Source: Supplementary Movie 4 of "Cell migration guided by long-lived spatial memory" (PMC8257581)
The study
The authors confine single cells to narrow printed fibronectin tracks, film them for hours to days, and ask what determines how they move and polarise.

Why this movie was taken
It follows front-back polarity during migration. The cells are MDCK epithelial cells on a 20 µm wide track, which runs horizontally; cells were treated with mitomycin C before experiments to stop division. They express PBD-YFP, a fluorescent biosensor that binds active Rac1 and Cdc42, two activators of actin protrusions. The signal is shown in false colour; no colour key is given, but dark blue appears to be low and yellow to white high. Single panel, spinning-disk confocal, 40X oil objective, focused on the basal plane of the cells. The track itself is not shown. More than one fluorescent object is in view, and no label says which is the cell of interest. 66 frames; the clock (hours:minutes) runs from 00:00 to 10:50, about 10 min per frame. Scale bar 50 µm.

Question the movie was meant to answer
How is the PBD-YFP signal distributed along the cell over time, and how does this relate to the cell's shape and movement?

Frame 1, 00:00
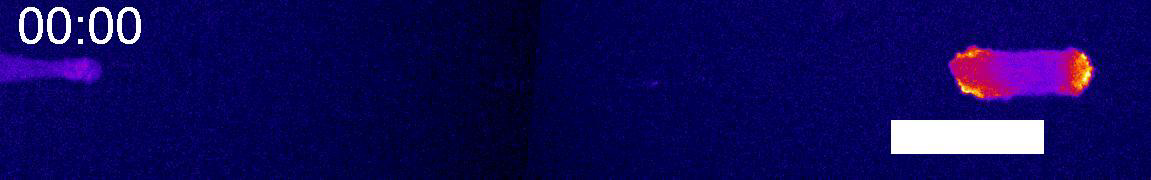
A single MDCK epithelial cell on a fibronectin track is reduced to nearly one-dimensional migration: integrins grip the strip, and protrusion is possible mainly at the two ends. In migrating cells generally, GTP-loaded Rac1 and Cdc42 drive branched actin assembly through WAVE, N-WASP and Arp2/3 to extend a lamellipodium, while RhoA-driven myosin contraction retracts the rear. PBD-YFP binds the active GTPases, so its enrichment at the basal membrane marks where protrusion is being promoted, although unbound probe and local cell thickness also add signal. With division blocked by mitomycin C, the movie can test whether one end keeps the active GTPases, and whether that end leads.

At the start, the bright cell has no single clear front. It is about 45 µm long and spans roughly the track width, with PBD-YFP concentrated at both ends and lower through the middle. The end facing the other cell carries a broader zone, strongest at its corners, while the far end has a compact bright rim. Probably two protrusive poles are competing, but one frame cannot show movement. The second, dimmer object, cut off by the field edge, is narrow with a small knob at its tip, resembling a trailing tail; its dimness may simply reflect lower probe expression.

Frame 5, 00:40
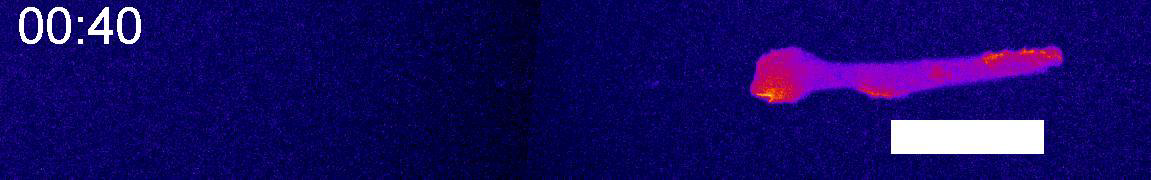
The cell has broken its two-ended symmetry: the pole facing the other cell now leads, though active Rac1/Cdc42 is not confined to it. That pole advances about 65 µm in 40 min, fastest in the first 20, and spreads into a pad as wide as the track. The opposite end stays nearly anchored until 00:30, so the cell stretches from about 45 to 100 µm before its tail withdraws roughly 12 µm. Protrusion thus outruns retraction, probably because rear adhesions hold until tension or myosin contraction frees them.

PBD-YFP peaks across the leading pad at 00:10, then dims while the pad keeps advancing; spreading may simply thin the probe layer. The rear rim fades by 00:20, but patches return there and appear along the narrowed body, some on small side bulges. These are probably transient lateral protrusions onto exposed fibronectin. The dim neighbour's tip slides out of view, supporting its reading as a trailing tail.

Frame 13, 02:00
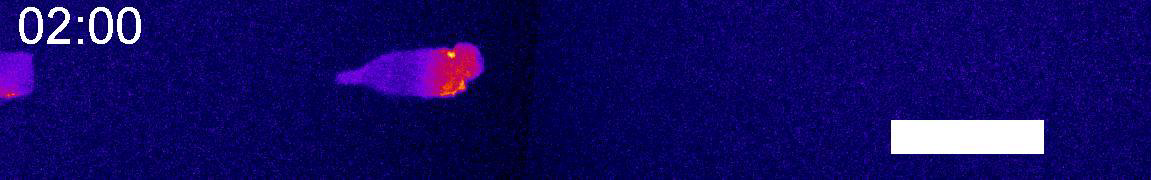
The cell first completes its step toward the neighbour's side, then reverses polarity. The long rear finally lets go: it retracts about 125 µm between 00:40 and 01:10 while the front advances about 55 µm, so the cell shortens from about 100 to 30 µm. Myosin contraction and stored tension probably drive this recoil once adhesions fail. Active Rac1/Cdc42 then concentrates at the leading half and the cell travels compactly at about 2 µm/min; the sharp stripe at 01:20 is an image-seam artefact.

By 01:50 the cell is only about 20 µm long and PBD-YFP is strongest at the former rear. Ten minutes later that pole has extended about 32 µm, while the old front has narrowed into a low-signal tail. The signal thus switches ends before visible backward movement, consistent with Rac1/Cdc42 relocation initiating the reversal. A blunt cell end re-enters, but about 100 µm away at 01:50, so direct contact did not cause the turn.

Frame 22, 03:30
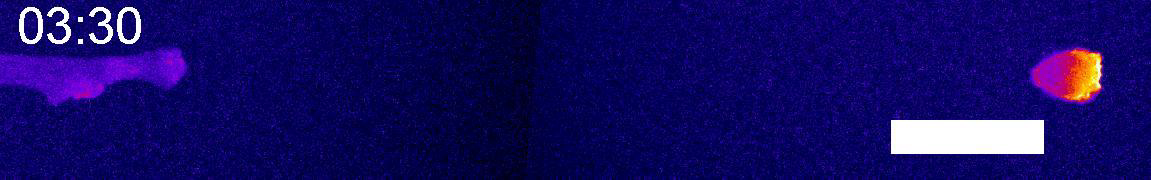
The cell has settled into a stable single-front state after its reversal. It advances about 200 µm in 90 min, roughly 2.2 µm/min, without turning back. The low-signal tail lets go first, recoiling about 46 µm by 02:10 and shortening the cell from about 48 to 30 µm; thereafter the rear keeps pace and length stays around 25 to 34 µm. Protrusion and retraction are now coupled, unlike the earlier stretch and recoil, probably because a short cell keeps its rear adhesions under steady contractile load.

PBD-YFP fills the front half by 02:10 and stays there, brightest along the ragged, track-wide leading edge and low in the tapered rear. The zone brightens until about 02:50, but much of this is probably optical, because the cell is leaving a dim band of the field beside the image seam; the front-rear contrast persists well outside that band. Feedback between active Rac1/Cdc42 and branched actin, with contractility excluding them from the rear, could hold this polarity.

The neighbour's visible end advances about 50 µm, much more slowly, with weak, patchy signal. By 03:30 it is elongated with a side bulge, suggesting less focused polarity, though its other end is out of view.

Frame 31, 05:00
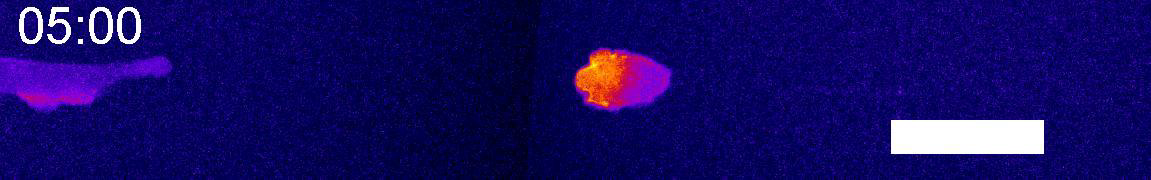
The cell reverses polarity again, so the single-front state was persistent but not permanent. At 03:30 active Rac1/Cdc42 still marks the old front; by 03:40 PBD-YFP rims both poles, and the former rear has widened and advanced about 9 µm. The sampling is too coarse to show whether signal preceded movement this time. The new pole wins: by 04:00 the old front has dimmed, yet it stays anchored, so the cell stretches from about 25 to 92 µm by 04:10 and roughly triples its spread area, while its centre moves at only about 1 µm/min.

Patches on the flanks appear and change sides until 04:30, probably short-lived rival protrusions. From 04:10 the rear gives way in steps, then recoils about 50 µm between 04:30 and 04:40, leaving a thin retraction fibre. The front then speeds up from about 1.4 to 2.4 µm/min and PBD-YFP fills the leading half, brighter than in the stretched cell, consistent with release of tail drag and regained compact polarity.

The neighbour was about 270 µm away at the turn and makes little net movement, so contact with it was not the trigger; something beyond the opposite field edge could have been. The bright cell itself closes the gap to about 130 µm by 05:00.

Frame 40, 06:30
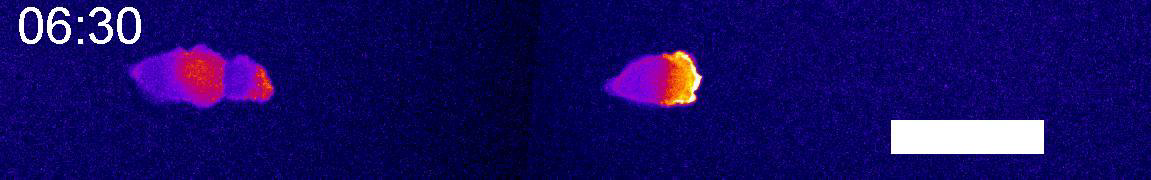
The bright cell keeps its single front to about 05:30, advancing 83 µm at 2.6 to 3 µm/min, then reverses a third time. At 05:30 active Rac1/Cdc42 is still confined to the old front; by 05:40 PBD-YFP rims both poles of a now rectangular, 32 µm cell. By 05:50 only the new front is rich and it has advanced about 22 µm, while the old front has narrowed into a low-signal tail, stretching the cell to about 49 µm. That tail recoils about 43 µm by 06:00, so there is no long stretch, probably because its adhesions release sooner. The new edge then advances at a steady 2 µm/min; its brightening is hard to read as rising activity, because the cell is leaving the dim band beside the image seam.

The old front stopped within about 7 µm of where it had turned near 01:50. The reversals near 01:50, 03:40 and 05:40 therefore fit an internal polarity rhythm or a fixed turning place, perhaps the limit of track the cell has already visited and altered. The neighbour, about 75 µm away at the turn, was not touched.

The neighbour also turns: its tail withdraws, then a blunt, signal-rich end returns. A constriction separates it from a second signal-rich zone behind, probably the front of a follower cell pressed against its rear. Contact inhibition out of view might have turned it.

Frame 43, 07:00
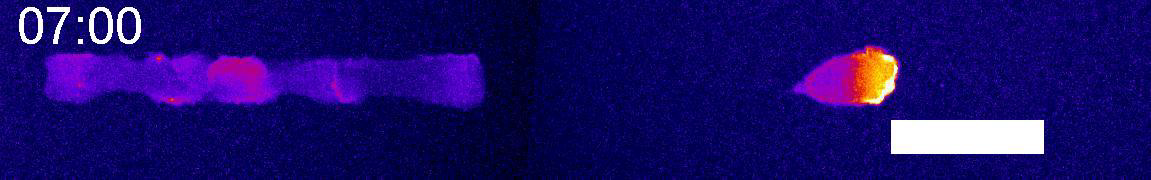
The bright cell keeps the single front it set at its last reversal, while the dim neighbour extends in both directions. The bright cell's front advances about 64 µm (2.1 µm/min), with active Rac1/Cdc42 filling its leading half and its rear keeping pace. Its fastest step, about 25 µm by 06:40, ends with a smooth leading edge whose bright rim has mostly faded; the rim returns with slower advance, so rim brightness does not set speed here.

The neighbouring body lengthens from about 46 to 144 µm. The end facing the bright cell gains about 69 µm, mostly after 06:40, and the far end about 28 µm. PBD-YFP is weak at both spreading ends, probably partly because thinning dilutes the probe. A bright middle block and flank patches appear by 07:00. Two overlapping cells pulling apart is the likelier reading: the constriction persists as a narrow groove near the tip at 06:40, edges still cross the interior at 07:00, and the body spreads to roughly 1.6 times the largest area the bright cell has reached. One cell with competing fronts is not excluded.

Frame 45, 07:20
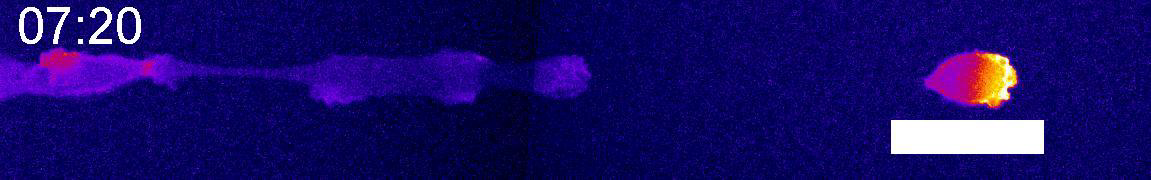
The bright cell stays in its coupled single-front state, while the dim neighbouring body is pulled into two parts, which favours two cells separating over one cell with competing fronts. The bright cell's front advances about 39 µm (2 µm/min), and its rear slightly outpaces it, shortening the cell from about 34 to 30 µm. Active Rac1/Cdc42 fills the leading half throughout; the front rim dims at 07:10 and recovers by 07:20 without a change in speed, so the broad zone tracks direction better than the rim does.

In the neighbour, the signal-rich block and the patch behind it travel roughly 55 to 65 µm away from the bright cell, while the opposite end advances about 35 µm toward it. A 40 µm strand now links the two parts, probably a trailing tail whose adhesions or cell-cell contacts still hold; no rupture is visible. One extremely stretched cell remains possible. The dim gap behind the neighbour's near pad lies beside the image seam, so its depth may be exaggerated.

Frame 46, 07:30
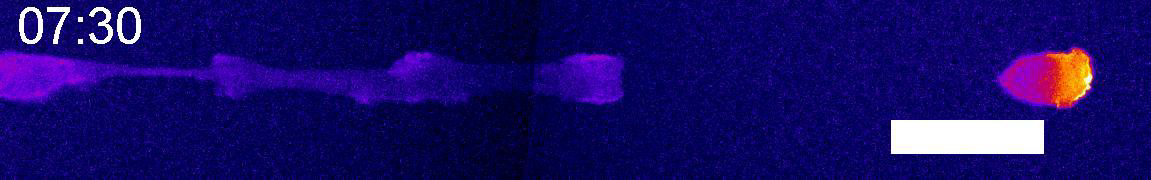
The bright cell stays locked in its single-front state: front and rear both advance about 24 µm (2.4 µm/min, slightly faster than before), so its length holds near 30 µm. Active Rac1/Cdc42 remains confined to the leading half, with a fairly sharp step down to the tapered, low-signal rear. PBD-YFP dims across that zone, however, and the brightest rim survives mainly at one flank of the front. Speed did not fall with it, again suggesting that the front-rear difference sets direction while signal level is a poor guide to speed.

The dim neighbour keeps pulling apart without rupture. The end facing the bright cell advances about 10 µm and its pad widens to about the track width, while the signal-rich block at the other part leaves view. A flared pad now sits about 30 µm farther back along the strand than the near part's previous rear limit. It is probably a new protrusion from that part, although a contact zone sliding between two cells would look similar. That part may therefore have two competing ends.

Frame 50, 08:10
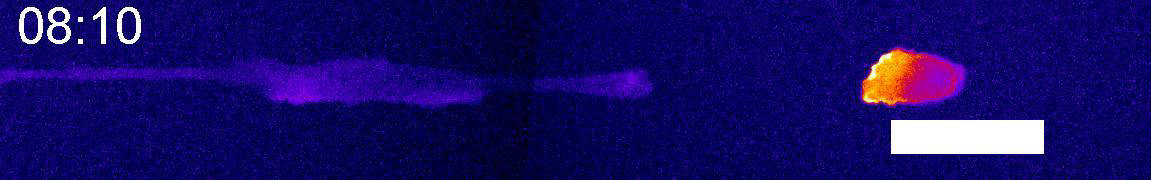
The bright cell reverses polarity a fourth time, this time after contracting. By 07:40 its rear catches up 20 µm while the front gains 13 µm, shortening it to about 23 µm with active Rac1/Cdc42 still at the old front. By 07:50 PBD-YFP fills the opposite pole, which has advanced 22 µm, while the old front tapers into a low-signal tail. That tail recoils 32 µm by 08:00, and the cell then advances steadily at about 2.1 µm/min. The switch falls between frames, so whether signal preceded movement is unresolved.

The roughly two-hour spacing of reversals fits an internal rhythm, perhaps Rac1/Cdc42 feedback coupled to delayed contractility. But the place recurs as well: the front stopped within about 3 µm of its furthest point at the 03:40 turn, just as the two opposite turns nearly coincided. Because run speed hardly varies, these timings cannot separate a clock from a turning place, set perhaps by the limit of track the cell has already visited or by an unseen obstacle beyond the nearby field edge.

The dim neighbour remains connected by a long strand, its near tip advancing only fitfully. The flare seen at 07:30 moved toward the bright cell, weakening my reading of a backward-growing end.

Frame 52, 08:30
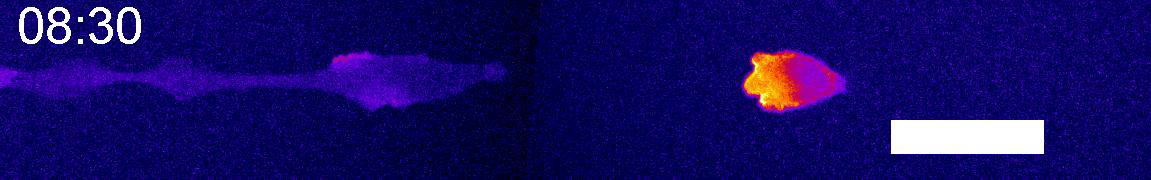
The bright cell settles back into coupled single-front migration after its fourth reversal. Front and rear each travel about 39 µm in 20 min (2 µm/min), but out of step: the rear gains more ground first, shortening the cell from about 33 to 27 µm, then the front pulls ahead and restores the length. Active Rac1/Cdc42 stays in the leading half, while the rear ends low and pointed, probably under contractile load. The front becomes lobed around a notch, so protrusion is uneven locally without disturbing overall polarity.

The dim neighbour's near part briefly broadens toward the bright cell, although its narrow tip is already withdrawing. The tip then recoils faster, losing about 14 and then 34 µm, and PBD-YFP brightens at the flanks of the wide region behind it, perhaps as it repolarises away. The cells stay at least 65 µm apart, so contact did not trigger this. The strand persists and thickens in places, leaving one or two cells unresolved.

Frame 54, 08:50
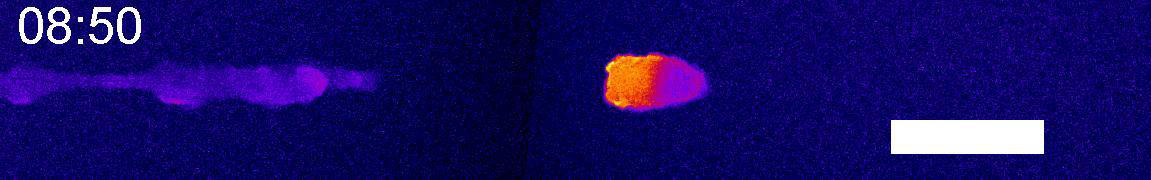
The bright cell keeps its single front, now with front and rear almost perfectly in step. Both travel about 45 µm in 20 min (roughly 2.2 µm/min), and length stays near 33 µm. Active Rac1/Cdc42 still fills the leading half and drops sharply to the low-signal rear. The notched front fills in to a nearly straight, track-wide edge by 08:50, so local protrusion evens out without a lasting gain in speed. The rear rounds off from its point, probably as a trailing adhesion releases.

The neighbour's near part does repolarise away, as I suspected. By 08:40 PBD-YFP is strongest at the end of its wide region farthest from the bright cell; that end advances about 25 µm per frame while the tail recoils about 41 µm overall, briefly leaving a thin retraction fibre. By 08:50 the brightest areas are a rounded rear zone, perhaps thicker contracted cell body, and a flank patch near the front. The strand and the bulge beyond it move along too, so both bodies now travel the same way, about 70 µm or more apart, without touching.

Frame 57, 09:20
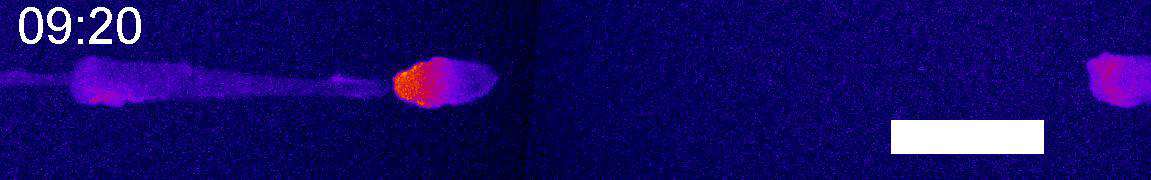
The bright cell holds its single front right up to the neighbour, closing a 74 µm gap to about 2 µm or less. Its front advances about 69 µm at 2 to 2.4 µm/min, while the rear lags by 09:10, stretching the cell to about 41 µm, then catches up. PBD-YFP appears to dim across the leading half and then partly recover, but the cell is crossing the dim band beside the image seam, where it dimmed on every earlier crossing, so no drop in activity can be inferred. The tapered front at 09:20 still carries the active Rac1/Cdc42, so any contact has not yet switched polarity.

The neighbour's turn away was not final: its near tip spreads into a small pad and regains about 15 µm by 09:10. It then withdraws at least 12 µm as its broad region shifts away, perhaps after brief unseen contact.

A third cell enters behind the bright one, its blunt, signal-rich end advancing about 19 µm in 10 min. Cells do therefore lie beyond that edge, so unseen encounters there could explain the turns near 03:40 and 07:50, without needing an internal rhythm.

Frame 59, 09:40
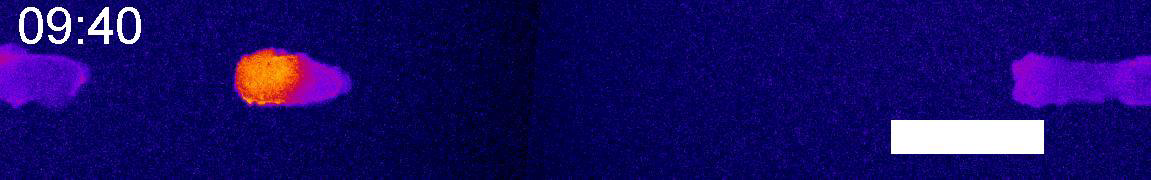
The bright cell does not reverse after nearly touching the neighbour. Its single front persists while the neighbour clears the track ahead. The front advances about 23 and then 29 µm (2.3 to 2.9 µm/min) and the rear about 24 µm in each step, so length rises from about 34 to 38 µm. The tapered front broadens and active Rac1/Cdc42 still fills it. PBD-YFP also brightens and its rich zone widens, but the cell is leaving the dim band beside the image seam, so more activity need not lie behind the faster protrusion.

The neighbour's near end recoils about 38 and then 60 µm, opening a gap of about 47 µm. It probably released a stretched tail, perhaps after contact. Meeting a retreating tail is not a head-on collision, so contact could still explain the reversals near the opposite edge.

By 09:40 the front is about 20 µm past the place where the cell turned near 01:50 and 05:40, on track the neighbour has just vacated. That turning place was therefore no fixed barrier; perhaps the neighbour's earlier passage made the track beyond it more acceptable, though nothing here reports the surface.

The third cell advances about 12 µm per frame. Its front dims as a waist appears behind it, so it may be stretching, or a second body may follow.

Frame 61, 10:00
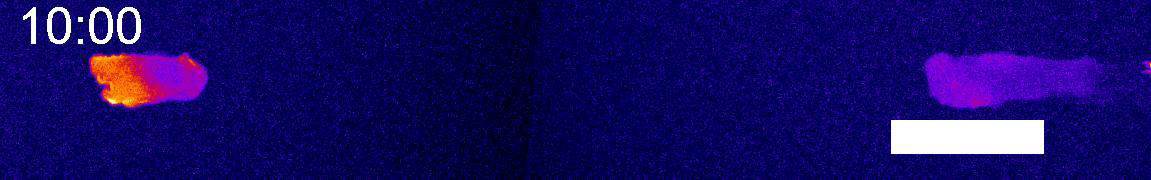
The bright cell keeps its single front, but its rear shows a possible early sign of rivalry. Front and rear each travel about 47 µm in 20 min (2.3 µm/min), out of step: the rear surges 33 µm first, shortening the cell from 38 to 30 µm, then gains only 13 µm while the front adds 22 µm. Adhesions probably release and then hold again. Active Rac1/Cdc42 still dominates the leading part, although the front becomes notched. By 10:00 the rear is blunter, with a PBD-YFP patch on a small flank bulge. This resembles the two-pole signal before earlier turns, but similar patches have also faded without one.

The neighbour withdraws at least 29 µm and leaves view, so the track ahead is clear as far as we can see. The third cell advances 13 and then 15 µm. Its waist smooths out and a faint tail emerges, favouring one stretched cell over two, while a small bright object, perhaps a follower, enters behind it.

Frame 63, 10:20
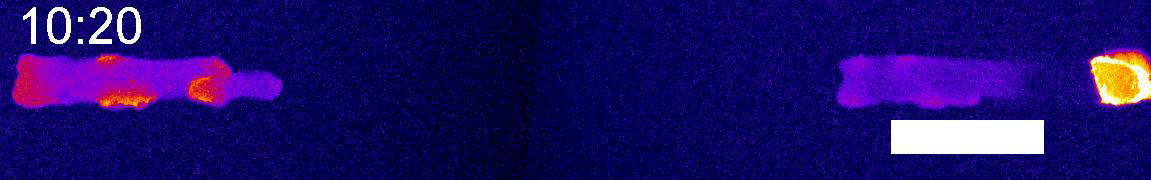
The bright cell loses its single front and becomes two-ended, so the rear patch at 10:00 did precede a rival protrusion. By 10:10 both poles carry active Rac1/Cdc42: the old front has advanced about 16 µm and the former rear has pushed out about 18 µm the opposite way. The cell stretches from about 38 to 72 µm, then 89 µm, around a low-signal middle. PBD-YFP dims at the old front, yet the cell's total basal signal rises by about half as its spread area doubles, so the probe and active GTPases are probably spread over more membrane rather than lost.

The rivalry is unresolved at 10:20. The second pole's tip is now narrow and low in signal, with a rich crescent behind it and flank patches mid-cell, suggesting competition among several sites. No contact is visible at either end. The timing, about two hours after the last turn, would fit an internal rhythm, but the place does not match: the old front is about 85 µm or more beyond its earlier turning place on this side.

The third cell advances steadily at 1.4 µm/min. The object behind it is a much brighter follower, perhaps with higher probe expression, whose pointed tip broadens into a blunt front.

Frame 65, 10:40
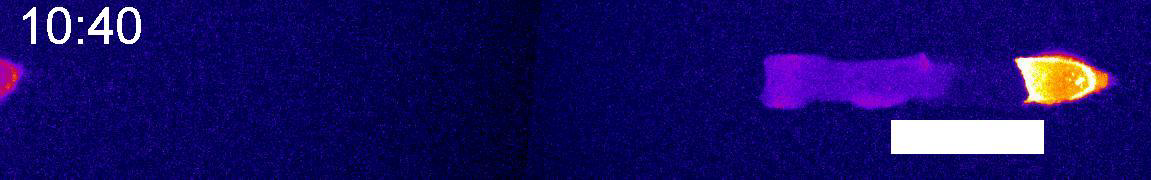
The bright cell resolves its two-ended state in favour of the old front, so this reversal apparently aborts. By 10:30 the rival pole has collapsed, its tip recoiling about 53 µm, then another 31 µm by 10:40 as the cell nearly leaves view. The first recoil exceeds usual migration speed, which suggests release of adhesions under tension in the stretched cell. At 10:30 the mid-cell patches have given way to a broad PBD-YFP-rich zone toward the old front, with a tapered, mostly low-signal tail, so active Rac1/Cdc42 has probably reconsolidated there, although compaction would also brighten it. A small rich arc remains just inside the tail tip and is still there at 10:40, probably a remnant of the rival pole. The leading edge itself is out of view.

This counts against a strict rhythm: loss of polarity may recur without always flipping direction.

The third cell's front advances about 11 and then 13 µm, still elongated with weak flank signal. The follower keeps a similar pace and lengthens from about 24 to 32 µm as its rear lags. Its intense signal encircles the body, perhaps from high expression or thickness, so polarity reads better from its broad front and pointed tail.

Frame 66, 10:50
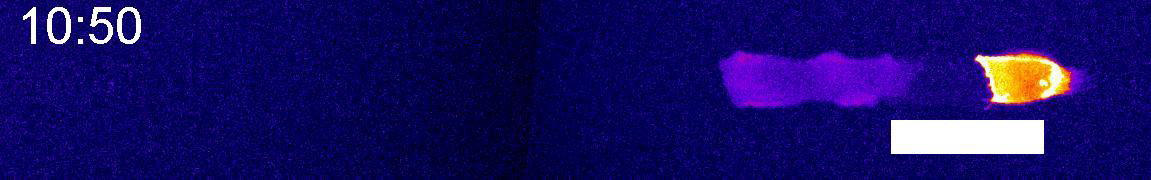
The bright cell finishes leaving view as its tail withdraws at least 7 µm, consistent with the old front winning, although its final polarity cannot be checked. The two cells still visible keep a single direction: the third cell's front advances about 14 µm and the follower's about 13 µm (1.3 to 1.4 µm/min), holding a gap near 20 µm, perhaps bridged by the third cell's faint tail.

The third cell stays about 63 µm long with weak PBD-YFP and small flank bulges, so persistent advance does not require a strong front-rich zone. The follower's concave front keeps leading from its corners, probably anchored at the track edges. Its PBD-YFP rim remains strong at both poles, and its pointed tail ends in a blunter, faint fringe about 4 µm wide, either a thin rear protrusion or residual tail.

Overall, active Rac1/Cdc42 distribution in the bright cell tracked its direction well. Front signal was lower in the slow, stretched episodes than in fast compact runs, but within compact runs it did not predict speed. Its four reversals clustered at two places on the track, so a remembered or altered stretch of track joins internal rhythm and unseen encounters as a possible cause; nothing in this movie decides between them.

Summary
Confined to a fibronectin track, the bright MDCK cell alternates between compact one-fronted runs and stretched, two-ended episodes, and the balance of active Rac1/Cdc42 between its poles accompanies its choice of direction. It starts two-ended (00:00), then one pole wins. The front outruns the anchored rear, stretching the cell to about 100 µm before the tail recoils (00:40 to 01:10), probably by contractility and adhesion release. It then runs compactly, mostly 23 to 40 µm long, at 2 to 3 µm/min, with PBD-YFP filling the leading half. It reverses near 01:50, 03:40, 05:40 and 07:50, turning back and forth between nearly the same two places about 270 µm apart; the 03:40 turn includes a second long stretch, to 92 µm, before recoil at 04:40. Each time PBD-YFP fills the new front while the old one becomes a low-signal tail. It closes on a withdrawing neighbour at 09:20 without turning and passes its former turning place onto track the neighbour had covered. At 10:10 to 10:20 both poles protrude again, stretching it to 89 µm, but the rival pole collapses by 10:30 and the cell leaves view, apparently still led by its old front. Dimmer neighbours, probably two overlapping cells, stretch and recoil, and a third cell and a bright follower advance steadily late on.

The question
Largely answered for the bright cell. PBD-YFP is front-rich during single-direction migration (05:00, 08:10, 09:40), marks both poles during polarity loss or transition (00:00, 03:40, 05:40, 10:10), and switches ends at reversals. Compact, tapered shapes accompany single polarity; long shapes accompany delayed tail release or competing fronts. Stretched cells have dimmer fronts and advance more slowly (about 1.4 against 2.1 µm/min), but within compact runs brightness does not predict speed. Apparent dimming mid-track recurs at every crossing of a dim band beside the image seam and is not biological. Causality is unresolved: only near 01:50 does the switch clearly precede visible backward movement, and 10 min sampling misses the other transitions. Without a volume marker, thickness and unbound probe also contribute, and the pattern rests mainly on one cell, although a companion PBD-YFP movie shows another cell with one rich end while shuttling and an elongated form without a single rich front for about 14 h while static.

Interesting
1. The four reversals fall at two recurring places, within about 7 and 3 µm, as well as roughly two hours apart. A clock and a place cue are confounded here because speed is nearly constant. The companion cell also turns at fixed ends, but over a shorter path and about every 45 min, so no universal two-hour clock applies. Cells might turn at the edge of track they have themselves altered; in fly hemocytes, self-deposited laminin does stabilise lamellipodia and persistence (PMC5695906). Confidence is moderate that place matters, low on the cause: other cells lie beyond the field edge. Comparing fresh tracks with tracks previously walked by cells, and labelling deposited matrix, would test it; the study's conditioned-track movie, where a cell runs far beyond the range of the control, points that way if conditioning means prior cell passage.

2. Losing single-front polarity need not flip direction: a second pole protruded, then collapsed. Total basal signal rose while the cell was stretched, so simple loss of active GTPase is unlikely; tension or competition between poles might decide which survives. Confidence is moderate for the event, low for the mechanism. Local photoactivation of Rac1, with membrane-tension and myosin reporters, could bias the contest.

3. The third cell advances persistently at about 1.3 µm/min (10:20 to 10:50) with weak, barely front-rich PBD-YFP. A shallow gradient may suffice, or low expression and thinning may hide it. Confidence is moderate that it persists, low on why. A ratiometric Rac1 sensor or co-expressed volume marker would distinguish these.

